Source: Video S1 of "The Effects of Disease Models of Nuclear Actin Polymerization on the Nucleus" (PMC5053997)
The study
The authors use cultured cells and human muscle tissue to ask how disease-related forms of actin, and cell stresses that act on actin, affect the organisation of the cell. One model is skeletal α-actin carrying the V163M point mutation, which is found in patients with an inherited skeletal muscle disease.

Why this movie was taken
It is the live view of the cell culture model. COS7 cells were transfected with V163M α-actin tagged with GFP. Green is the GFP-tagged mutant actin, so it reports where that protein is and how concentrated it is; only some of the cells take up and express it. Grey appears to be a transmitted-light image of the same field (not stated in the paper). There is one panel, filmed on an Olympus VivaView fluorescence microscope. The caption gives 22 h at 30 min intervals; the file has 47 frames, slightly more than that implies. The delay between transfection and the first frame is not stated. There is no printed clock or scale bar.

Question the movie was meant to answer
How is the GFP-tagged mutant actin distributed in living cells, and does its distribution change over the hours of filming?

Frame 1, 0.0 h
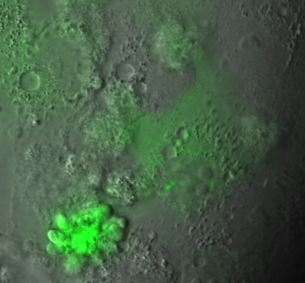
COS7 cells are flat, fibroblast-like kidney cells whose shape depends on actin cycling between soluble monomers and filaments. Actin also shuttles through the nucleus: in other cells importin-9 brings it in, with cofilin's part now disputed, and exportin-6 takes out profilin-bound actin (PMC12860355). Here some cells also make GFP-tagged skeletal α-actin V163M, a muscle isoform they would not normally rely on. V163M is linked to intranuclear rod myopathy and forms intranuclear rods in fibroblasts (PMC2657152), so the movie tests whether the mutant stays dispersed or gathers into assemblies, and whether these persist, move or grow.

At the start, the mutant actin is already in two states within one spread cell. Most is diffuse through the granular, organelle-rich cytoplasm, with no clear stress fibres, suggesting much of it is monomeric or in fine filaments too small to resolve. A little is concentrated into two short, straight rods and, between them, two much fainter specks. All four lie within the outline of an oval, GFP-poor region that holds two rounded, still dimmer bodies resembling nucleoli. This is probably the nucleus and the assemblies may be intranuclear, though one optical view cannot exclude assemblies above or below it.

A neighbour is compact, intensely fluorescent and covered in blebs, probably dying; its brightness partly reflects rounding, and one cell cannot show that the mutant caused it. Another spread cell carries diffuse GFP nearly as strong as the host's and a GFP-poor nucleus without visible rods.

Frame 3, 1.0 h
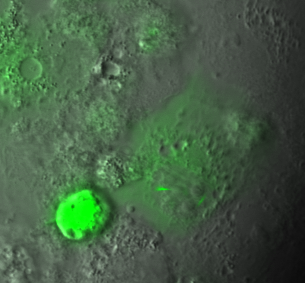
The mutant-actin rods are behaving like stable, stiff assemblies carried by the nucleus. Both persist for the hour and turn the same way, clockwise, by roughly 35-40°, while the line joining them and the nearby nucleolus-like bodies shift in the same sense. The two faint specks between them are clear again at 0.5 h in nearly the same arrangement, then almost fade at 1.0 h, probably with focus; so they are probably small assemblies on the same carrier. Coordinated turning fits nuclear rotation, which in other cells is driven by cytoskeletal forces on the envelope, and strengthens the intranuclear reading without excluding rods attached outside. The longer rod looks slightly extended, but tilt or focus could explain that.

Their host cell remains motile: it withdraws its upper arm and spreads a broad lamella toward the rounded neighbour, so the rods have not visibly blocked cytoplasmic actin remodelling. Diffuse mutant actin fills this lamella.

The neighbour loses most of its large blebs within 30 min and becomes a compact ball. Probably its cortex has reassembled beneath the membrane and pulled the blebs in, so my earlier "probably dying" was too strong; recovery, division-related rounding or death all remain possible.

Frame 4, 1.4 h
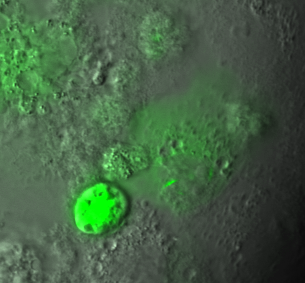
The nucleus is probably now turning back, carrying the mutant-actin rods as fixed cargo. Each rod and the line joining them swing anticlockwise by roughly 30-35° in about half an hour, while the distance between the rods barely changes. The two faint specks are visible again on the same side of that line. Rods adrift in flowing cytoplasm would be expected to change spacing and angle independently, so this rigid turning strengthens the case for a shared carrier, though rods anchored to the outside of the envelope would move the same way. The direction is opposite to the earlier turn, which suggests a shifting balance of cytoskeletal forces on the nucleus. The longer rod gains about a fifth in length while the shorter one blurs, so slow addition of actin and a focus change are both possible.

The host cell keeps remodelling: its lower margin retracts and its upper edge broadens, with mutant actin still diffuse there.

The rounded neighbour moves toward the host and stays compact, with a smoother outline and more dark, vacuole-like pockets that exclude GFP. It shows neither a cleavage furrow nor respreading, so its fate stays open.

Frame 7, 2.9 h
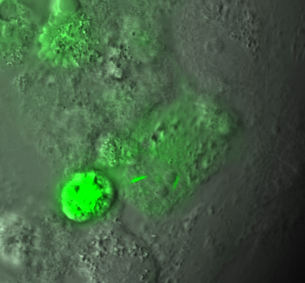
The mutant actin is probably still joining the rods, although slowly. The rod nearer the rounded neighbour lengthens by roughly a sixth and looks thicker, and the fainter one becomes a distinct spindle. The two specks between them also look larger at 2.4 h. Assemblies like these could grow from the diffuse pool, but better focus or less tilt could also sharpen them. The rods' spacing falls by about a tenth as the line between them swings back and forth, with nucleolus-like bodies still beside them, so the nucleus is probably still rocking its cargo.

The host cell extends narrow points above and below at 2.4 h, then withdraws both and becomes more compact, so its own cytoskeleton still works.

A second GFP-positive cell, spread at 1.4 h, contracts by 1.9 h into a scalloped, granular mass with large, smooth blebs that persist in changing form, suggesting stress or early death. The first rounded cell has neither divided nor respread in nearly 3 h, making mitosis unlikely. Neither cell shows resolvable rods, so rods cannot be blamed.

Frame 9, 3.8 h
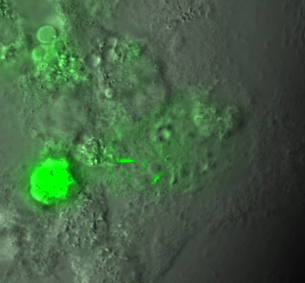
The nucleus probably makes another rigid turn while it shifts toward the rounded cell, still carrying the mutant-actin assemblies. Both rods and the line joining them swing clockwise by about 20-25° by 3.3 h, then turn only slightly further, while their spacing stays within about a tenth. The longer rod lengthens by 3.3 h and keeps only part of that gain, as changing tilt or focus would produce, so length in a single half hour is a poor guide to growth. The shorter rod and the speck between the two become brighter and sharper, which fits added actin or better focus.

The host cell withdraws its lower margin and spreads into a broader, fainter sheet. Its diffuse mutant actin dims while the rods' total signal rises only slightly, so thinning of the cytoplasm is likelier than recruitment into them.

The rounded neighbour moves away from the host, mostly after 3.3 h, and becomes more compact. The second contracted cell replaces its scalloped edge with a few large, pale blebs and loses GFP brightness; leakage through a failing membrane would fit and strengthens the case for death, though a focus change could contribute.

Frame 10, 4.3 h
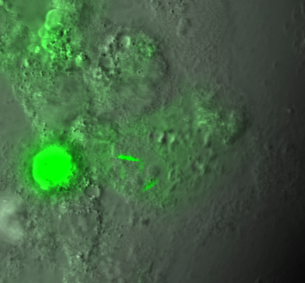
The nucleus probably continues its clockwise turn, with the mutant-actin assemblies still aboard. Each rod turns by about 10° and the line joining them by about 20°, while their spacing falls by about 6%. That mismatch means the motion is not perfectly rigid in this view; nuclear tilt or slight rod slippage could account for it. The longer rod gains about a quarter in length, the shorter one about a tenth, and the total rod signal rises by about a third. This fits mutant actin joining the rods, though a focus change may contribute. The longer rod's inner tip now reaches the nearby faint speck. Both faint specks have become short streaks that keep their places relative to the rods, so they are small assemblies rather than folds.

The host cell flattens the granular mass beside its rod-bearing end and spreads its lower margin, so its cytoplasm remains dynamic.

The rounded neighbour shifts along the host's edge and loses most of its visible GFP-excluding pockets, though signal saturation could hide them. The second contracted cell rearranges its blebs and looks brighter again, which weakens my earlier leakage argument for its death.

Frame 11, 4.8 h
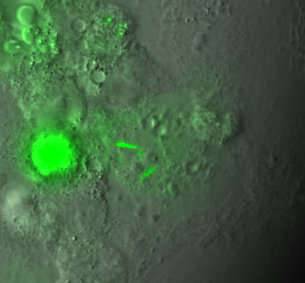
The nucleus probably stops turning during this half hour, with the mutant-actin assemblies still fixed to it. Both rods keep their angles and spacing while moving together with the nearby nucleolus-like bodies. The rounded neighbour shifts by about the same amount, so much of this travel may be field drift. Neither rod lengthens convincingly.

The two short streaks near the longer rod persist, look slightly longer and keep their places beside it, one of them still touching its inner tip. They behave as small mutant-actin assemblies on the same carrier, whereas the angular, fold-like line beyond the rod's other end disappears.

The host's granular mass does not share the shift, so its cytoplasm is still rearranging around the nucleus. Above the host, a weakly expressing cell draws away, and its mutant actin now appears as a few bright puncta, perhaps aggregates or degradative vesicles, though refocusing could sharpen them. The rounded neighbour's edge roughens, and the second contracted cell's blebs become larger and more separate; both remain unspread, consistent with continuing stress.

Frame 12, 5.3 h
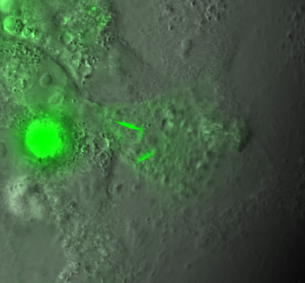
The nucleus probably resumes its clockwise turn, with the mutant-actin assemblies still aboard. The line joining the two main rods swings by about 10° and each rod by slightly less, while their spacing stays nearly constant. The longer rod gains about a fifth in length and the shorter one about a tenth, which fits added mutant actin or better focus. The small assembly beside the longer rod sharpens and meets its inner tip at an angle, so rod and side piece are still touching or overlapping.

The host cell's rod-bearing end and its granular mass move apart, and granular cytoplasm spreads between them, so the cell is still reshaping around its rods.

Next to the rounded neighbour, another cell now shows a smooth oval nucleus with two clear nucleolus-like bodies. Mutant actin appears diffuse over it, without resolvable rods, although glow from the neighbour and signal above or below may contribute. If it is nuclear, entry alone does not guarantee rod formation. The rounded neighbour becomes smaller and smoother but does not respread.

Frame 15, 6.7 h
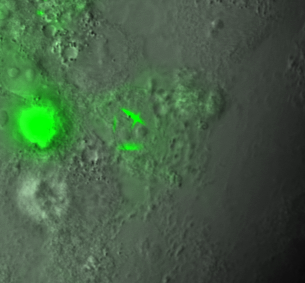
The mutant-actin assemblies are still turning clockwise with the nucleus, but no longer as one rigid set. The longer rod turns about 15-20°, mostly by 6.2 h, while the shorter rod and the line joining them turn about 30°. Nuclear tilt could cause this mismatch, but slippage of rods inside a turning nucleus fits too.

By 6.7 h the longer rod meets its side assembly part-way along rather than at its tip, making a cross. The junction moves about a fifth of the rod's length in the last half hour, while the rod itself hardly lengthens. Sliding of one rod past the other, or tilt shifting rods that lie at different depths, is therefore likelier than end growth; the main rods' spacing also falls by about a tenth at that moment, as tilt would produce. The second side streak turns the same way and sharpens into a small spindle, a fourth rod. The shorter rod lengthens by about a tenth, though tilt or focus could contribute. These assemblies lie in or at the edge of a smoother area with nucleolus-like bodies, supporting a nuclear location.

The host cell withdraws the side away from its rounded neighbour and spreads a smooth lamella below, filled with diffuse mutant actin. The neighbour gains a blunt point but does not respread, and the adjacent GFP-positive nucleus still shows no resolvable rods.

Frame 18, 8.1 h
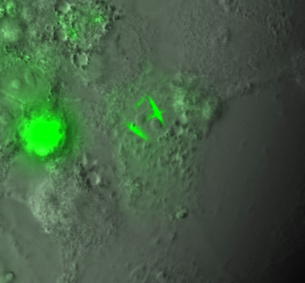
The nucleus probably makes its fastest clear turn so far, carrying the mutant-actin assemblies nearly as one set. The rods turn by only a few degrees until 7.2 h, while the line joining them swings by nearly 15°. By 7.7 h the two main rods and that line swing clockwise by about 25-30°, then turn little more. The nucleolus-like bodies between them turn the same way by a smaller amount. This strengthens the intranuclear reading, and makes nuclear tilt a better explanation than slippage for the earlier mismatch.

The cross-arm and the small spindle turn further than the main rods, both by about 35-40°, so they still agree with each other; a different tilt from the main rods would fit. The spindle's tip approaches the longer rod's end. The main rods lengthen by less than a tenth, so the existing assemblies are mainly being transported.

The host cell spreads granular cytoplasm into its smooth lower lamella, with diffuse mutant actin throughout. The rounded neighbour withdraws its point but stays unspread. The adjacent GFP-positive nucleus still lacks rods, while a granular cell above it shows more mutant-actin puncta, perhaps aggregates or degradative vesicles.

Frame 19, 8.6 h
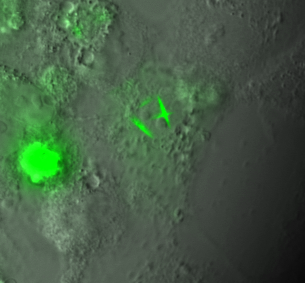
The nucleus probably keeps turning clockwise but much more slowly, with the mutant-actin assemblies still aboard. The two main rods turn by only about 5-10°, the line joining them by about 10° and the cross-arm slightly more, while rod spacing barely changes. The small spindle also turns and dims at the end nearest the longer rod's tip, but a faint continuation still reaches that tip. Its contact with the rod therefore probably persists, with that end tilted out of focus. No rod clearly grows over this half hour.

The larger movement is among the neighbours. The rounded cell travels more than half its own diameter along the host's flank, and the adjacent GFP-positive cell's nucleus and a pale granular cell shift the same way. The host barely follows, so this is not field drift. Probably the rounded cell is attached to, and carried by, moving spread neighbours. A bleb protrudes more from its leading side, but it does not respread. The adjacent nucleus still lacks resolvable rods.

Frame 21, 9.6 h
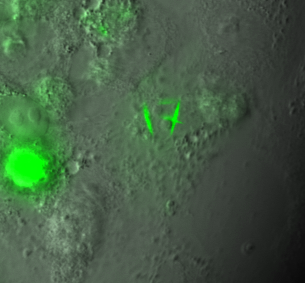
The nucleus probably speeds up its clockwise turn again, carrying the mutant-actin assemblies as one set. The two main rods and the line joining them each swing by about 30-35°, spread over both half hours, with spacing almost unchanged. The cross-arm and small spindle turn a similar way. This close agreement supports a single rigid carrier and favours tilt over slippage for earlier mismatches.

Both main rods and the spindle look about a tenth longer by 9.6 h, and the spindle clearly reaches the tip of the longer rod. Mutant actin may be adding to several rods at once, but changed tilt or focus could account for a gain this small.

The host cell shifts its rods and granular mass away from the rounded neighbour, which moves the opposite way, resorbs its bleb and stays unspread. In the adjacent cell, the nucleus sharpens: mutant actin appears diffuse across it, still without rods, so GFP signal there need not mean rod assembly.

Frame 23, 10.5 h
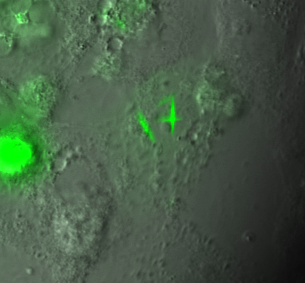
The nucleus probably reverses and turns anticlockwise, mostly after 10.0 h, carrying the mutant-actin assemblies with it. The two main rods and the cross-arm each swing back by about 15°, the line joining the rods by about 20°, and the small spindle by nearly 30°, with rod spacing nearly kept. So this nucleus rocks rather than spinning steadily, as a shifting balance of cytoskeletal forces would produce. The spindle still touches the longer rod's tip, which favours a lasting association. Both main rods look slightly longer, and the one without the cross-arm, now nearer the rounded neighbour, looks broader and rough-edged. It may be a bundle of finer filaments coming loose, but tilt or focus could also explain this.

The host withdraws its smooth upper lamella, and its granular mass becomes more lobed. The rounded neighbour and the adjacent GFP-positive nucleus move further away. In the blebbed, contracted cell, mutant actin concentrates in angular patches between large, pale blebs or vacuoles, perhaps as squeezed cytoplasm, consistent with continuing stress.

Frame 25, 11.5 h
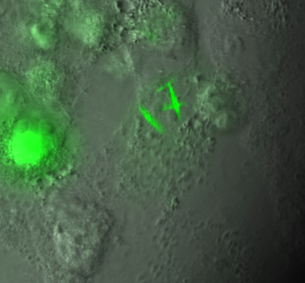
The nucleus probably keeps turning anticlockwise, carrying the mutant-actin rods almost rigidly. Both main rods and the line joining them swing by about 15°, slightly faster before 11.0 h, while spacing and lengths stay nearly unchanged. The cross-arm follows; the small spindle turns with them, then partly swings back. By 11.5 h the spindle's signal continues just past the longer rod's tip, so the contact may be becoming a crossing, as the cross-arm's did. Sliding, end growth or tilt could each cause this. The rod nearer the rounded neighbour looks smooth again, so my suggestion of loosening filaments is weaker and a focus change likelier.

The host's granular cytoplasm spreads below the rods, still filled with diffuse mutant actin. The rounded neighbour reverses toward the host and, by 11.5 h, has a smaller bright core with fresh blebs along one side. Its cortex is probably failing to hold the membrane again, weakening the case for recovery. The adjacent GFP-positive nucleus moves with it, still without resolvable rods.

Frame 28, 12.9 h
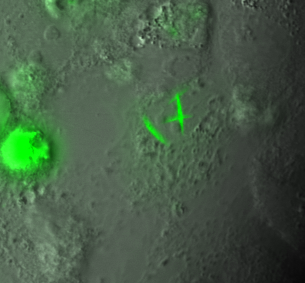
The nucleus probably rocks again, carrying the mutant-actin assemblies as one set. The two main rods and the line joining them swing clockwise by about 10-15° by 12.0 h, then return roughly halfway, with spacing nearly constant. Meanwhile the rods shift toward the granular cytoplasm, mostly by 12.0 h, while that cytoplasm's far end hardly moves. The nucleus is therefore probably repositioned within the host, rather than the whole field drifting.

The rod without the cross-arm begins to bow, convex away from the others, from about 12.0 h, while the cross-bearing rod stays straight. Bending is therefore likelier than a view effect on the whole set. The small spindle now extends on both sides of the longer rod's tip, so their contact has become a crossing. The cross-arm looks longer, but the main rods barely lengthen; sliding, slow addition of mutant actin or tilt could explain this.

The rounded neighbour loses its visible blebs by 12.0 h, then develops a ragged, GFP-poor pocket facing the host that persists, consistent with worsening damage. The granular cell above it swells smoothly, then by 12.9 h is granular again beside pale, nearly GFP-free vesicles, perhaps spent or detached blebs, though focus may contribute. The adjacent GFP-positive nucleus is leaving view, still without visible rods.

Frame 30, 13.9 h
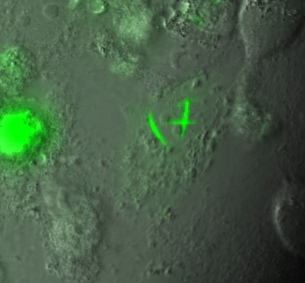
The nucleus probably turns clockwise again, carrying the mutant-actin assemblies: both main rods swing by about 15°, the line joining them and the cross-arm by about 10°, with spacing nearly kept. The cross-bearing rod does most of its turn by 13.4 h, the other is spread over both half hours. That unevenness could be tilt, or bending: the slight bow in the rod nearer the rounded neighbour deepens by about half by 13.4 h and stays, convex away from the others. The rod may be pressed along the nuclear envelope, so these rods are probably stiff but flexible. It also lengthens by about a tenth, which could still be tilt. The spindle keeps its crossing but dims, perhaps from focus.

The host stretches its granular cytoplasm below the rods, and a straight ridge appears above them by 13.9 h, perhaps a fold or an overlapping cell edge; mutant actin there stays diffuse.

The rounded neighbour moves partly out of view and back, and its GFP-poor pocket shrinks, which weakens my reading of worsening damage. It stays compact.

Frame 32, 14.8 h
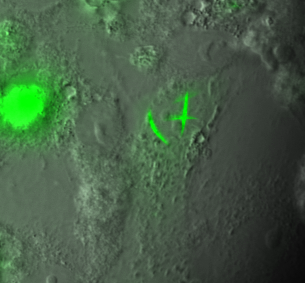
The nucleus has probably almost stopped turning, while the host cell around it changes shape strongly. The two main mutant-actin rods and the line joining them change angle by only a few degrees, and the cross-arm and spindle keep their crossings. The bowed rod keeps its curve at 14.3 h and bends further by 14.8 h, hugging the border between the smooth, nucleolus-containing area and granular cytoplasm. That supports a flexible rod bent along the nuclear envelope. The main rods lengthen by less than a tenth, too little to show growth in one hour.

The host narrows below the rods into a long strip, mostly after 14.3 h, with diffuse mutant actin throughout and no resolvable stress fibres. The ridge above the rods is gone by 14.3 h, so a transient fold is likelier than a lasting cell edge.

A pale, granular neighbour advances along the host's flank, its oval nucleus outpacing the rounded cell; it may be squeezing the host. The rounded cell moves the same way and its GFP-poor pocket nearly disappears, but it stays unspread.

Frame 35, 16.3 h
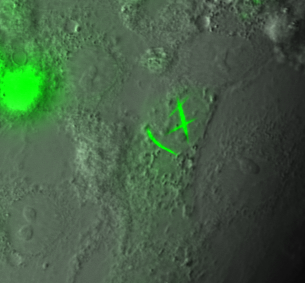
The nucleus probably rocks back, turning anticlockwise after its near-halt and taking the mutant-actin assemblies with it. Both main rods and the line joining them swing by about 20°, and the cross-arm and spindle by slightly more. Most of the main rods' turn comes between 15.3 and 15.8 h, while their spacing and both crossings persist. The bowed rod stays curved along the border with the granular cytoplasm throughout, which supports bending against the nuclear envelope rather than passing tilt. It lengthens by roughly a tenth and the cross-arm by more, while the cross-bearing rod changes little and the spindle becomes clearer; added actin and better focus could both contribute.

The host gathers granular cytoplasm below the rods and its far flank straightens, with diffuse mutant actin throughout. Weakly labelled neighbours bring their nuclei into both sides of the area, perhaps confining it. The pale neighbour's nucleus keeps travelling past the host, slowing by 16.3 h. The rounded cell follows less far and stays unspread, with a persistent GFP-poor vesicle or bleb beside it.

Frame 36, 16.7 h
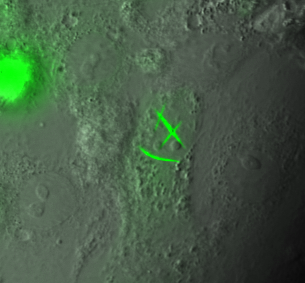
The nucleus probably continues its anticlockwise turn, with the mutant-actin assemblies still acting as one rigid set. All four rods and the line joining the main rods swing by about 20-25°, while their spacing and both crossings persist. Two nucleolus-like bodies are now distinct between the main rods, and the curved rod follows the border of this smooth area against granular cytoplasm. That is strong support for rods enclosed by, or tightly bound to, the nuclear envelope. The lengths of all four change by only a few percent in this half hour, so the interval shows transport rather than growth.

The host withdraws its upper flank, and the rods shift away from it toward the pale granular neighbour. Nearby nuclei move differently, so this is not field drift; the retracting edge may be pushing or pulling the nucleus along. The rounded cell moves further from the host, still unspread, and faint strands appear between it and the pale neighbour, perhaps stretched membrane or cytoskeletal bundles.

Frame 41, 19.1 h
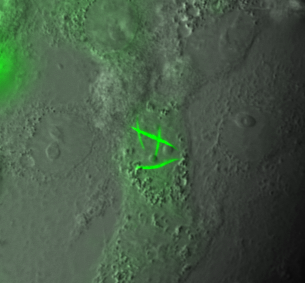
The nucleus probably keeps turning anticlockwise, gradually and fastest in the last half hour, carrying the mutant-actin assemblies as nearly one set. All four rods and the line joining the two nucleolus-like bodies swing by about 25-35°. This match is the best evidence yet that the rods share the nuclear interior, though firm attachment to the envelope remains possible. Both crossings persist. The curved rod stays along the granular border but changes shape: its single arc is deepest near 18.2 h, then flattens, and by 19.1 h it is a shallow S, with one end closer to the cross-bearing rod's tip. A rod loaded at its ends or pushed from both sides could buckle this way. The cross-bearing rod lengthens by about a seventh and the spindle by about a quarter, gained step by step, so mutant actin is probably still joining them.

The host extends its GFP-filled cytoplasm below the nucleus, and organelles gather in a cup under the curved rod. Nuclei on both flanks travel the opposite way; shear from both sides should largely cancel, so passing neighbours alone do not explain the turn. The rounded cell leaves view, so its dimming does not show loss of mutant actin.

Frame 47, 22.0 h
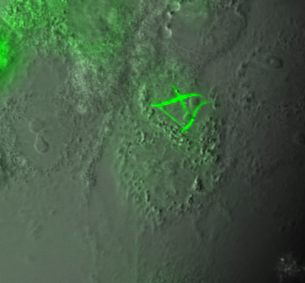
The nucleus probably keeps turning anticlockwise until about 21.5 h, then nearly stops. All four mutant-actin rods swing by about 35°, fastest between 20.1 and 21.0 h, and the nucleolus-like bodies turn with them, again supporting rods inside the nucleus. They are also being deformed: the curved rod's shallow S deepens, and the cross-bearing rod, nearly straight at 19.1 h, bends at its far end from 19.6-20.1 h. Pressure from the envelope on rods nearly as long as the nucleus could cause this. Lengthening has almost stopped: the main rods change by only a few percent and the total rod signal levels off, as contact with the envelope or a spent soluble pool would produce. From 20.6 h the spindle no longer clearly projects beyond the cross-bearing rod, so that crossing was probably not permanent; sliding or tilt could explain its loss. Its other end now meets the curved rod, nearly closing a frame.

The host withdraws its long lower strip into a thin tail by 21.0 h, then pulls in and rounds its margin as the nucleus moves away from it, typical of rear retraction in a crawling cell. Actin-dependent remodelling therefore continues, with mutant actin still both diffuse and in persistent rods.

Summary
One COS7 cell keeps its V163M actin in two states for 22 h: diffuse through the cytoplasm and concentrated in rods, probably inside the nucleus. All four rods are already there at 0 h, as two short rods and two faint specks that keep their arrangement within a GFP-poor oval; the specks become the cross-arm and the spindle. Single intervals rarely prove growth, but the whole movie does. The cross-bearing main rod is about twice its starting length at 4.3 h, more than two and a half times at 8.6 h, nearly three and a half times at 13.9 h and over four times by about 19 h. The other main rod lengthens about fivefold, and both specks lengthen several-fold. Lengthening is fastest early and nearly stops after about 19 h. Tilt or focus explains brief changes, but hardly this sustained trend in all four. Mutant actin is probably joining from the soluble pool.

The nucleus probably carries the rods, turning mainly clockwise until 9.6 h and mainly anticlockwise afterwards, with reversals. One rod bows from about 12 h and is S-shaped by 19.1 h; the cross-bearing rod bends from about 20 h. The host still spreads and retracts, so cytoplasmic remodelling continues.

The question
The movie answers this partly. Distribution is clear for one cell: mutant actin is diffuse in the cytoplasm and concentrated in four rods, without resolvable stress fibres. It changes: two short rods and two specks at 0 h become a cross plus separate rods by 8.6 h and a nearly closed frame by 22 h. A nuclear location is strongly suggested by the GFP-poor oval around them at 0-0.5 h and by rods turning with nucleolus-like bodies (8.1, 16.7, 19.1 and 22.0 h), but no envelope or DNA marker proves it. Other expressing cells show diffuse signal, puncta or compact, saturated bodies, without resolvable rods. In other work, V163M formed intranuclear rods in fibroblasts and incorporated poorly into fibres (PMC2657152), whereas GFP-tagged wild-type actin joined stress fibres in muscle cells (PMC1779783). With no wild-type control here, the movie itself cannot attribute rods or cell stress to V163M.

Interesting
1. Four rods lengthen together while no fifth is seen to appear. Seeding, finished before filming, may be rare and elongation favoured, with existing rods capturing available mutant actin. I am confident of the growth, less so of the mechanism. Photobleaching marked segments in 3D movies would show where subunits join, and whether they exchange.

2. The main rods curve, and lengthening stalls, as they approach the width of the nucleus. Growth against the envelope may load both rod and nucleus, but squeezing of the nucleus by its neighbours could bend rods too, and a depleted pool could stop growth. The bending and stall are clear; their cause is a moderate-confidence guess. Labelling lamin and DNA, then softening the envelope by lamin A/C depletion, would test whether curvature and final length change and whether nuclei deform or rupture.

3. The nucleus rocks and rotates while carrying the rods, by well over 100° each way. Cytoskeletal forces on the envelope could drive this, and the rods may merely make it visible. I am confident of the turning but unsure whether rods affect it. Comparing rod-bearing, rod-free and wild-type-actin cells, with LINC complexes or microtubule motors disrupted, would separate these possibilities.

